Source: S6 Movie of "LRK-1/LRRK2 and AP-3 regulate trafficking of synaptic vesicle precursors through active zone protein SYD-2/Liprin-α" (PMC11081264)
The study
The authors film fluorescently tagged synaptic vesicle and lysosomal proteins in the touch receptor neurons of living, anaesthetised C. elegans, and compare wild type with mutants in motor, sorting and active zone genes.

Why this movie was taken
It shows one mutant, unc-104(e1265tb120), the weaker of two cargo-binding-defective alleles used for UNC-104/KIF1A, a kinesin motor known to carry synaptic vesicle proteins. Green is SNG-1::GFP, a transmembrane synaptic vesicle protein; red is CTNS-1::mCherry, a lysosomal transporter; overlap looks yellow. The view is one PLM mechanosensory neuron, with the cell body on the right and the first part of its process running left, so anterograde is leftward. The two colours were taken one after the other at 1.3 frames per second, for about 3 min, so a moving object may look slightly offset between colours. There is a scale bar, but its length is not given.

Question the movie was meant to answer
In this motor mutant, where are the two markers found, do they move, in which direction, and do they travel together or separately?

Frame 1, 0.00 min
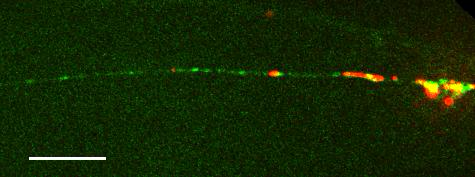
This PLM touch neuron makes its synaptic vesicle and lysosomal membrane proteins in the cell body, sorts them through the Golgi and endosomes, and sends carriers out along axonal microtubules whose plus ends point away from the soma. UNC-104/KIF1A normally binds synaptic vesicle precursors and walks them outward, while dynein brings cargo back. In other work, synaptic vesicle and lysosomal proteins were reported to share carriers in fly and mouse neurons, but to travel separately in another study of rat and mouse neurons (PMC7478246). Here the motor binds cargo poorly, so the movie asks what still leaves, and in whose company.

At this moment the soma holds the largest store of both proteins, with SNG-1 and CTNS-1 heavily overlapping beside patches rich in only one. Just outside it, the process contains an elongated CTNS-1 compartment with SNG-1 in only part of its length, and farther out a compact CTNS-1 body has SNG-1 along its soma-facing side. Small CTNS-1 spots lie nearby and farther out. Faint SNG-1 puncta, mostly without detectable CTNS-1, continue to the distal end of the view, so some SNG-1 has entered the axon despite the weakened motor. The long compartment could be one tubule or several crowded carriers, probably stalled or slow, but a single frame cannot show movement.

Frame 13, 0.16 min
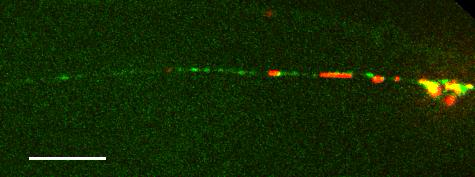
The neuron carries a long CTNS-1 compartment outward, away from a rounder CTNS-1 body that stays near the soma. The compartment travels a little under its own length in about 10 s, fairly steadily but with a slower stretch midway, and it keeps its length. That suggests one tubular carrier pulled along microtubules, probably by residual UNC-104 or another plus-end motor such as kinesin-1; the movie cannot say which.

This corrects the earlier reading: the long compartment was at least two organelles end to end, and one was mobile. Whether the tubule was pulled off the round body or had only overlapped it is unclear.

The bright SNG-1 spot at their junction stays with the round body, so most of the local SNG-1 does not leave with the tubule. A faint SNG-1 signal does overlap the tubule, but this could be shared cargo or static SNG-1 being passed. The farther mixed body and most resolvable SNG-1 puncta barely move.

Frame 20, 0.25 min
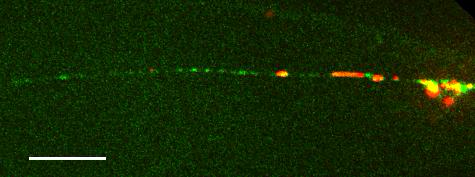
The neuron reverses the CTNS-1 tubule: it creeps outward a little, stalls, then runs back toward the soma in the last 2 s or so, more than twice as fast as it went out and without changing length. Such a switch suggests that opposing motors share one carrier, with dynein probably driving the return.

The faint SNG-1 that overlaps the tubule is brightest at two sites that stay put while the tubule slides across them, so most of it is resident axonal SNG-1 rather than cargo. A weaker signal may travel with the tubule, but it is too dim to trust.

The farther mixed body moves slowly somaward by a little over half its length, then slows. Its SNG-1 punctum shifts much less, so the body slides over the punctum and the two look more mixed; overlap explains this better than shared transport. A small, more distal CTNS-1 spot pauses, then heads outward without detectable SNG-1, showing that CTNS-1 carriers can still run anterograde. Most resolvable SNG-1-only puncta stay put, as expected if UNC-104 rarely engages them.

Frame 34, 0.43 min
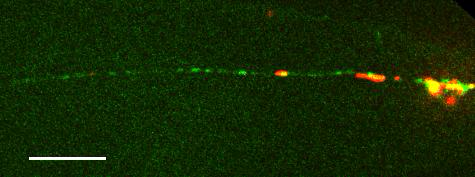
The neuron parks the CTNS-1 tubule: its somaward run continues for about 4 s, then stops with its inner half lying over the round body, which has barely moved, and its outer half still protruding distally. This resolution cannot separate docking, fusion or simple side-by-side contact.

Weak SNG-1 puncta remain along the axon the tubule has just vacated, at the same sites as when the tubule covered them, and its outer end now looks poorer in SNG-1. These puncta were therefore resident axonal SNG-1, not cargo that the tubule took along.

The farther mixed body runs outward by nearly its own length, then drifts back more slowly nearly to its starting point. Its SNG-1 punctum holds its place, left on the soma-facing side when the body moves out and covered again when it returns. This CTNS-1 carrier can therefore still move anterograde, but without net progress, probably because opposing motors alternate.

The small distal CTNS-1 spot continues outward fairly steadily. SNG-1 overlaps it only intermittently, perhaps as it crosses stationary puncta, although faint shared cargo is possible. Most brighter SNG-1-only puncta remain in place.

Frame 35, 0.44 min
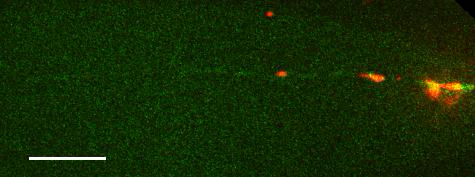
The neuron shows no resolvable transport in this step of about 0.8 s. The mixed body, the tubule beside the round body and the small CTNS-1 spot nearer the soma all hold their places. Most axonal SNG-1 puncta fade together, whether isolated or near CTNS-1, and the soma's outline changes while a CTNS-1 spot off the axon sharpens. Motors or membrane fusion could hardly do this along the whole process at once; a shift of focus, perhaps from slight movement of the worm, explains it better.

The mixed body's apparent loss of SNG-1 is therefore not evidence of sorting, because weak signal drops below detection first. Nor can I say that the small distal CTNS-1 carrier has left or stopped; it is simply no longer detectable. In the soma, this different optical section still shows overlapping SNG-1 and CTNS-1 alongside CTNS-1-rich and SNG-1-rich regions, so the mixed store spans more than one depth.

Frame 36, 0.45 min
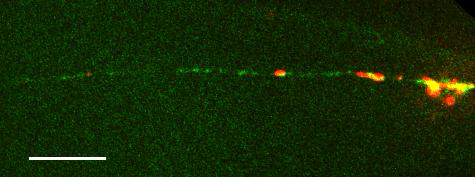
The neuron's transport machinery again makes no resolvable net progress in this step of under a second. The SNG-1 puncta reappear together along the process while the off-axon CTNS-1 spot fades, the reverse of the previous step. Delivery by motors could not refill the whole axon so quickly, so this supports the focus-shift reading: the puncta had been there all along.

SNG-1 reappears beside the mixed body's CTNS-1, so its absence a moment ago was optical. The round body keeps its SNG-1, whereas the outer end of the adjoining CTNS-1 tubule has little. A small CTNS-1 spot is visible again far out in the axon, probably the earlier outbound carrier, although the gap prevents certain tracking; SNG-1 puncta lie close by, but shared cargo is unproven.

In the soma, a round CTNS-1 compartment with little SNG-1, probably a lysosome, is sharp again beside the mixed store, where it had been before the focus slipped. Its separateness is therefore not a new sorting event, although it shows that some lysosomal protein is already stored apart from SNG-1.

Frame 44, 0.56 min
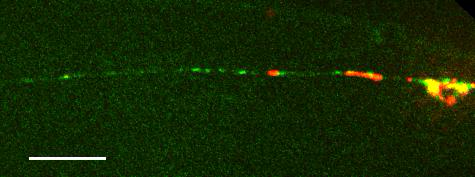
The neuron moves CTNS-1 carriers in both directions at once, so motors of both polarities remain active while UNC-104 binds cargo poorly. The parked tubule slides slowly and fairly steadily outward again, its tip advancing while the round body's soma-facing end stays put. The pair lengthens, as expected if two organelles are sliding apart, although stretching of a joined compartment would look similar. SNG-1 stays mainly near their overlap, so little visibly leaves with the tubule.

The mixed body creeps outward about half its length in small steps. Its SNG-1 now sits mostly beside CTNS-1 on the soma-facing side; it could be trailing or being left behind.

Near the soma, a small CTNS-1 spot runs somaward for about a second, slows, then parks short of the cell body, probably after a brief dynein-driven run.

The small distal CTNS-1 carrier goes outward in bursts and pauses until it overlaps an SNG-1 punctum that was already there and barely moved. This supports crossing over shared cargo for that overlap.

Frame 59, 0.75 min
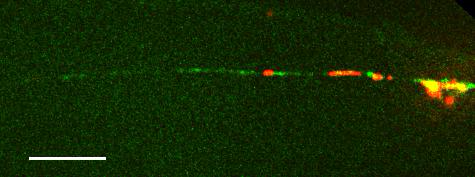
The neuron sends the CTNS-1 tubule outward again and separates it from the round body. The tubule first slips somaward by only about a sixth of its length over some 4 s, then reverses and speeds up until a clear gap opens. It comes away at its former length, so fusion into one compartment or stretching now looks unlikely. The bright SNG-1 spot stays with the round body, while fainter SNG-1 overlaps the departing tubule, possibly a small shared load.

The small CTNS-1 spot near the soma stays parked for a second or two, runs outward for about 4 s and parks beside the round body.

The mixed body moves outward by nearly its own length, then partly back, but its soma-facing SNG-1 punctum hardly moves and a gap opens between them. The punctum is therefore mostly a stationary neighbour rather than cargo of this carrier.

The distal CTNS-1 carrier leaves the stationary SNG-1 punctum behind, confirming that they had only crossed, then slows. Its later disappearance coincides with widespread SNG-1 fading, probably defocus.

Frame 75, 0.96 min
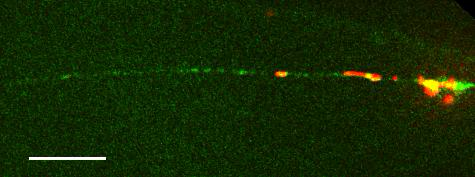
The neuron brings its larger CTNS-1 carriers back toward the soma, probably by dynein. The tubule pauses for about 2 s, retreats roughly half its length over the next 5 s, then parks against the round body, closing the gap. This third meeting again leaves both recognisable, so contact or overlap explains it better than fusion.

As the tubule withdraws, a faint SNG-1 punctum emerges where the two signals had overlapped, and the bright SNG-1 at the round body stays put while the tubule slides onto it. Much of the small shared load I suggested at 0.75 min was therefore probably stationary axonal SNG-1.

The mixed body also steps somaward, pauses, and steps again, closing over the SNG-1 punctum beside it. Because that punctum hardly moves until the last step, their renewed overlap need not mean shared cargo. Most other SNG-1 puncta hold position, so CTNS-1 carriers move while SNG-1 largely does not.

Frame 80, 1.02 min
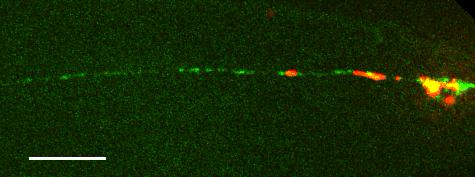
The neuron carries both larger CTNS-1 carriers farther toward the soma, probably by dynein, while SNG-1 largely stays where it was. The mixed body creeps somaward for about 3 s, then jumps in the last step, ending about its own length from its start. As it goes, an SNG-1 punctum appears on its distal side, about where the two had overlapped.

I therefore correct the name: the "mixed body" is better read as a CTNS-1 carrier passing over resident SNG-1, though a faint shared load remains possible.

The tubule holds briefly, slides deeper alongside the round body over about 1.5 s, then parks. The axon it vacates again shows SNG-1 puncta, supporting static SNG-1 over shared cargo. The round body and the small CTNS-1 spot beside it shift only slightly, partly with the soma, so some of that is probably worm movement.

The distal SNG-1 puncta sharpen in place, probably through focus, and the soma's mixed store is little changed.

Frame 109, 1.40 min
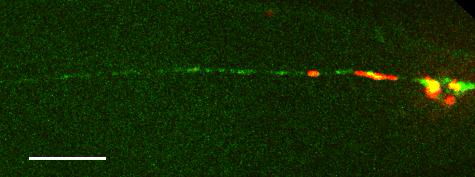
The neuron sends another small CTNS-1 carrier out along its axon. It appears just outside the soma, probably having left the CTNS-1 store there, halts for about 8 s short of the small spot already parked, then catches up with it. Together they reach the round body, which now carries a thin CTNS-1 tail on its soma-facing side; this could be contact or fusion. Neither spot carries detectable SNG-1, so lysosomal protein can still move into the axon without much synaptic vesicle protein when UNC-104 binds cargo poorly.

The former mixed body steps somaward, hovers, then moves about its own length in the last 4 s, probably by dynein. Its former SNG-1 neighbour stays behind across a widening gap, which strengthens the reading that they were only overlapping.

Far out, a faint CTNS-1 carrier makes two somaward runs separated by a pause, then parks at an SNG-1 punctum that was already there.

The tubule holds, then makes two short outward excursions over resident SNG-1, each followed by a withdrawal that uncovers it. The bright SNG-1 at the round body and most axonal puncta hold position.

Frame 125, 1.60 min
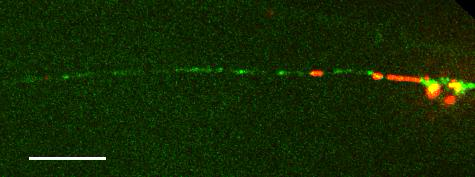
The neuron hauls the CTNS-1 tubule back past the round body almost to the soma, probably by dynein. The tubule first creeps outward for about 5 s, then reverses and accelerates, emerging on the soma side with its length intact and a gap behind it. The two organelles therefore did not fuse lastingly; the tubule could slide past the round body.

The bright SNG-1 stays at the round body, partly on it and partly as a separate punctum just distal. The exposed tubule carries no clear SNG-1, so its earlier SNG-1 signal was largely overlap with resident SNG-1.

The round body's tail resolves into two small CTNS-1 spots, favouring contact over the fusion I left open at 1.40 min. The passing tubule then hides them or sweeps them along.

The former mixed body shifts slightly somaward, then hovers. The faint CTNS-1 carrier parked farther out leaves its SNG-1 punctum and runs somaward past puncta that stay put, until it reaches the former mixed body and can no longer be told apart from it. Just before that, a second faint CTNS-1 carrier enters from the distal end of the view, also heading somaward.

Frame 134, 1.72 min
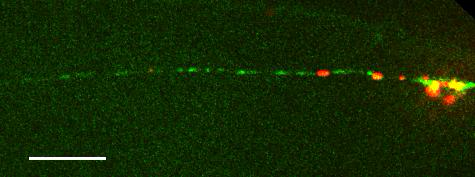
The neuron returns the CTNS-1 tubule to the cell body, probably by dynein. The tubule slides steadily into the soma within about 5 s, and a CTNS-1 strand then bridges the two mixed stores there. The strand is probably the tubule itself, now stationary, but overlap hides whether it has fused with either store. The SNG-1 at the axon's exit looks mixed while the tubule crosses, then stands alone again, so this too was overlap.

The two small CTNS-1 spots emerge as the tubule leaves, so they had been hidden, not swept along as I allowed at 1.60 min. One moves outward and merges visually with the round body; the other creeps somaward, then parks.

Far out, the second faint CTNS-1 carrier, which came in from the distal end of the view, runs somaward past SNG-1 puncta that stay put, speeds up midway, then slows. It is not the carrier that had just reached the former mixed body, since both were visible at once. The former mixed body hovers, then shifts about half its length somaward. Lysosomal cargo thus still travels largely without SNG-1.

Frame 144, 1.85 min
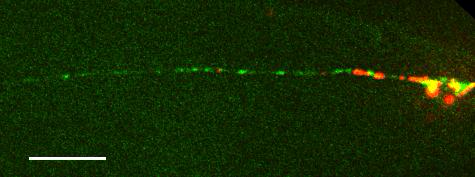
The neuron pulls two CTNS-1 carriers toward the soma, probably by dynein, while sending a third out. The former mixed body runs about two and a half lengths in about 4 s, then halts beside the SNG-1 punctum at the round body. SNG-1 that lay ahead of it ends up behind, so it passed resident SNG-1 rather than carrying it. A faint, stationary CTNS-1 spot stays where the body had been; it could have been shed, or be the faint carrier that ran into the body at 1.60 min. In the last step the body lengthens onto the SNG-1 punctum, perhaps by stretching or by uncovering a second organelle.

The faint distal CTNS-1 carrier also goes somaward in bursts past SNG-1 puncta that hold position.

In the last 2 s or so, a CTNS-1 tubule emerges from the soma toward the parked small spot, as the strand bridging the mixed stores thins and breaks. It is probably the returned tubule, which would argue against complete fusion there and suggest that plus-end motors can re-engage it. A second elongated CTNS-1 compartment has meanwhile appeared at the soma's far side, so the soma holds more than one such organelle and the identity is not certain.

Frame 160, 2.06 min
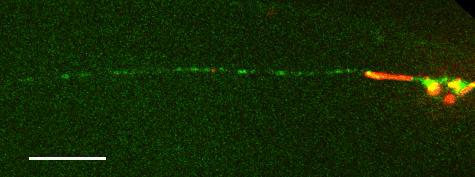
The neuron sends a CTNS-1 tubule out of the soma again, so plus-end transport of lysosomal cargo persists with this weakened UNC-104. The tubule creeps over the parked small CTNS-1 spot, then slides faster about midway until its rear clears the soma and its tip reaches the round body. This strengthens the case that it had docked with, or lain across, the mixed stores without lasting fusion. The SNG-1 at the axon's exit stays behind.

The former mixed body steps outward and meets the faint CTNS-1 spot it had left behind, then returns somaward and merges visually with the tubule and round body into one long CTNS-1 stretch. The resident SNG-1 punctum holds position and looks mixed only once covered, so overlap explains this better than loading. As the body turns back, a small CTNS-1 spot separates from its distal edge, either uncovered or shed, looks briefly mixed on a resident SNG-1 punctum, then runs somaward without it and joins the same stretch.

The faint distal CTNS-1 carrier runs briefly somaward, reverses outward, and parks while SNG-1 puncta stay put, consistent with opposing motors alternating on it.

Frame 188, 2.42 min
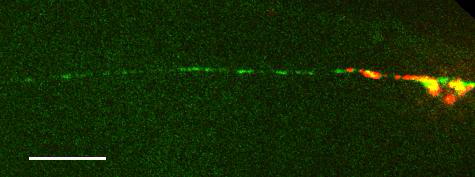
The neuron hauls two CTNS-1 carriers somaward, probably by dynein, and again leaves SNG-1 behind. The tubule first slips slowly outward, its rear drawing away from the soma, and then holds. After about 14 s in all it reverses and speeds up, and in the last few seconds its rear covers the soma's nearer mixed store. That region looks more mixed only as the tubule arrives, so overlap explains it better than loading.

The retreat uncovers the round body with its SNG-1 and the small parked CTNS-1 spot, so the single long stretch was several organelles side by side. The round body now looks half as long again, probably because the former mixed body lies against it.

A small CTNS-1 spot edges out beyond the round body's SNG-1, detaches from the distal side and moves outward without detectable SNG-1. It is much smaller than the former mixed body, so it is more likely the small spot that joined this stretch at 2.06 min, though shedding is possible. The faint distal carrier makes its longest run yet, fastest early on and with a pause midway, past SNG-1 puncta that hold position. It runs in to meet this outbound spot, after which the two cannot be told apart.

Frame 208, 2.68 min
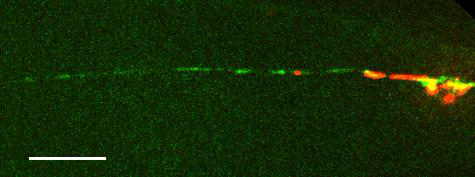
The neuron sends the small CTNS-1 spot that had detached from the round body on a long outward run: it pauses for about 2 s, speeds up, then travels fairly steadily across the axon's SNG-1 puncta. It briefly looks mixed while crossing local SNG-1, which then remains behind. The faint carrier that ran in to meet it is not seen again, so it either merged with this spot or stays hidden. A small lysosomal carrier can therefore still make a long anterograde run in this mutant without clear SNG-1, on residual UNC-104 or another plus-end motor.

The tubule also creeps outward, slips back once, and advances again, with its rear still overlapping the soma's nearer mixed store. The parked small CTNS-1 spot first steps outward, then disappears as the tubule arrives. When the tubule slips back, the spot is not uncovered, so it was probably picked up by the tubule or joined the round body.

CTNS-1 at the round body shifts somaward by about a quarter of its length, leaving SNG-1 concentrated at its distal tip. This suggests that even this close pairing is partly overlap between separate compartments, although some SNG-1 may be shared.

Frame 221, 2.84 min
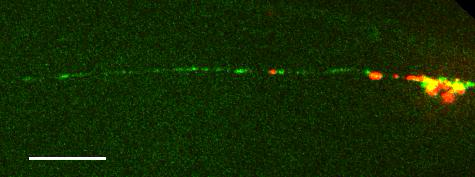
The neuron pulls the CTNS-1 tubule back to its cell body, probably by dynein. The tubule first lunges outward to touch the round body, its rear just clearing the soma's nearer mixed store, then reverses for about 5 s and slows to a halt with most of its length over that store.

Its retreat exposes a small CTNS-1 spot, without detectable SNG-1, that then creeps outward. My reading at 2.68 min that this spot had joined the tubule or round body now looks doubtful: it was probably hidden, although release from the tubule is possible.

The distal CTNS-1 carrier runs outward across an SNG-1 punctum, looks mixed only while crossing, then steps back slightly and parks beside it. The punctum barely moves.

The round body shortens as its distal edge draws somaward, leaving SNG-1 as a separate punctum just beyond. This strengthens the case for neighbouring compartments, although weak SNG-1 still overlaps the body. In the soma, the round CTNS-1 compartment that had stood apart now abuts the mixed stores; the soma shifts slightly at the same time, so true contact and a change of view cannot be separated. CTNS-1 carriers thus keep shuttling both ways while most axonal SNG-1 stays put.

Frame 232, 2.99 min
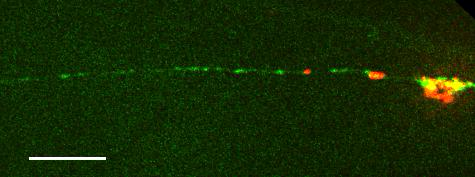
The neuron withdraws its CTNS-1 tubule into the cell body, probably by dynein, while still sending smaller CTNS-1 carriers out. The tubule advances slightly, draws back, then leaves the axon within about 1.5 s, and overlap hides whether it fuses with the soma's mixed store. As it retreats, a second small CTNS-1 spot appears just beyond its tip, either uncovered or pinched off. This spot joins the first visually, and the pair moves outward over about 4 s until it merges visually with the round body. Neither spot carries detectable SNG-1.

The distal CTNS-1 carrier pauses about 3 s, reverses across its SNG-1 neighbour, runs somaward, then parks. The punctum stays behind, confirming that their pairing was only proximity.

SNG-1 at the round body's distal tip also holds position. Through the last frame, lysosomal carriers thus shuttle both ways, largely without SNG-1. Most axonal SNG-1 stays put, consistent with poor UNC-104 engagement, although dim moving SNG-1 could escape detection.

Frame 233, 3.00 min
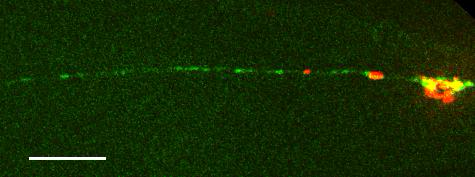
The neuron makes no resolvable transport step in this last interval of under a second. The distal CTNS-1 carrier stays parked between SNG-1 puncta, the round body keeps its place with SNG-1 at its distal tip, and the tubule has not re-emerged from the soma. The brighter SNG-1 puncta hold position, while the faintest ones farther out and near the round body change only in brightness and outline. That is no more than flicker near the detection limit, so it is not evidence that SNG-1 moved.

The movie therefore ends with SNG-1 and CTNS-1 overlapping heavily in the soma but largely apart in the axon. CTNS-1 carriers shuttled both ways, whereas most SNG-1 puncta stayed put, as expected if this UNC-104 engages synaptic vesicle cargo poorly. Without a wild-type comparison here, I cannot say how much of that immobility is due to the mutation, and dim shared cargo remains possible.

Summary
PLM makes SNG-1 and CTNS-1 in its soma, where both remain concentrated and overlap heavily throughout. Plus-end motors carry organelles outward along axonal microtubules and dynein probably returns them; this UNC-104 binds its cargo poorly.

A CTNS-1 tubule moved out (0.16 min), reversed, and separated from a nearly stationary round body (0.75). It passed that body (1.60), entered the soma (1.72), probably re-emerged (1.85 to 2.06) and withdrew again (2.99). A second CTNS-1 body wavered early, then went somaward (0.96 to 1.85). Small CTNS-1 carriers left the soma region (1.40) or ran out distally (0.16 to 0.75, 2.68). At least two separate faint ones ran somaward from far out (1.40 to 1.60, and 1.60 to 2.42).

Most axonal SNG-1 puncta held position. Pairings that looked like shared cargo mostly came apart as CTNS-1 moved on, leaving SNG-1 behind. CTNS-1 carriers thus shuttled both ways while little SNG-1 visibly moved.

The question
The movie answers this partly. Both markers overlap heavily in the soma (0.00, 3.00) but are largely separate in the axon, where faint SNG-1 puncta extend to the edge of the view. CTNS-1 moves in both directions: outward at 0.16, 0.75, 1.40 and 2.68 min, somaward at 0.25, 1.60, 1.85 and 2.42. Most resolvable SNG-1 is stationary, and CTNS-1 carriers cross it without taking it along (0.25, 0.75, 1.02, 1.60, 2.84). In the study's wild-type movie of the same markers, by contrast, many SNG-1 puncta move both ways, some along CTNS-1 tracks, although a few clusters stay put there too.

Shared transport is not excluded. The round body keeps some overlap, and a faint SNG-1 signal follows the tubule and the second body, but it is no stronger than around CTNS-1 compartments outside the axon, so colour leakage could explain it. One neuron of each genotype cannot show how much of the SNG-1 immobility is due to the mutation.

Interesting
1. SNG-1 puncta keep nearly the same sites for 3 min while CTNS-1 carriers pass over them. They may be tethered carriers, perhaps at microtubule ends or actin. I am confident of the immobility, unsure of the cause. Test: photobleach puncta, and image microtubule ends and actin with SNG-1 in wild type and mutant.

2. The tubule repeatedly meets and passes the round body, keeping its length, and shuttles between axon and soma. Opposing motors probably share it, with soma contacts that may be transient. I am confident of the reversals, moderately so that it never fused with the round body, and less sure that the tubule leaving the soma is the one that entered. Test: photoconvert CTNS-1 on the tubule to look for mixing, and image it in kinesin-1 and dynein mutants.

3. SNG-1 and CTNS-1 overlap in the soma but largely not on moving carriers, so sorting may precede or accompany exit. Confidence is low to moderate, because soma overlap may be optical and axonal SNG-1 is dim. Test: super-resolution or simultaneous two-colour imaging at the axon's exit, in wild type and sorting mutants.

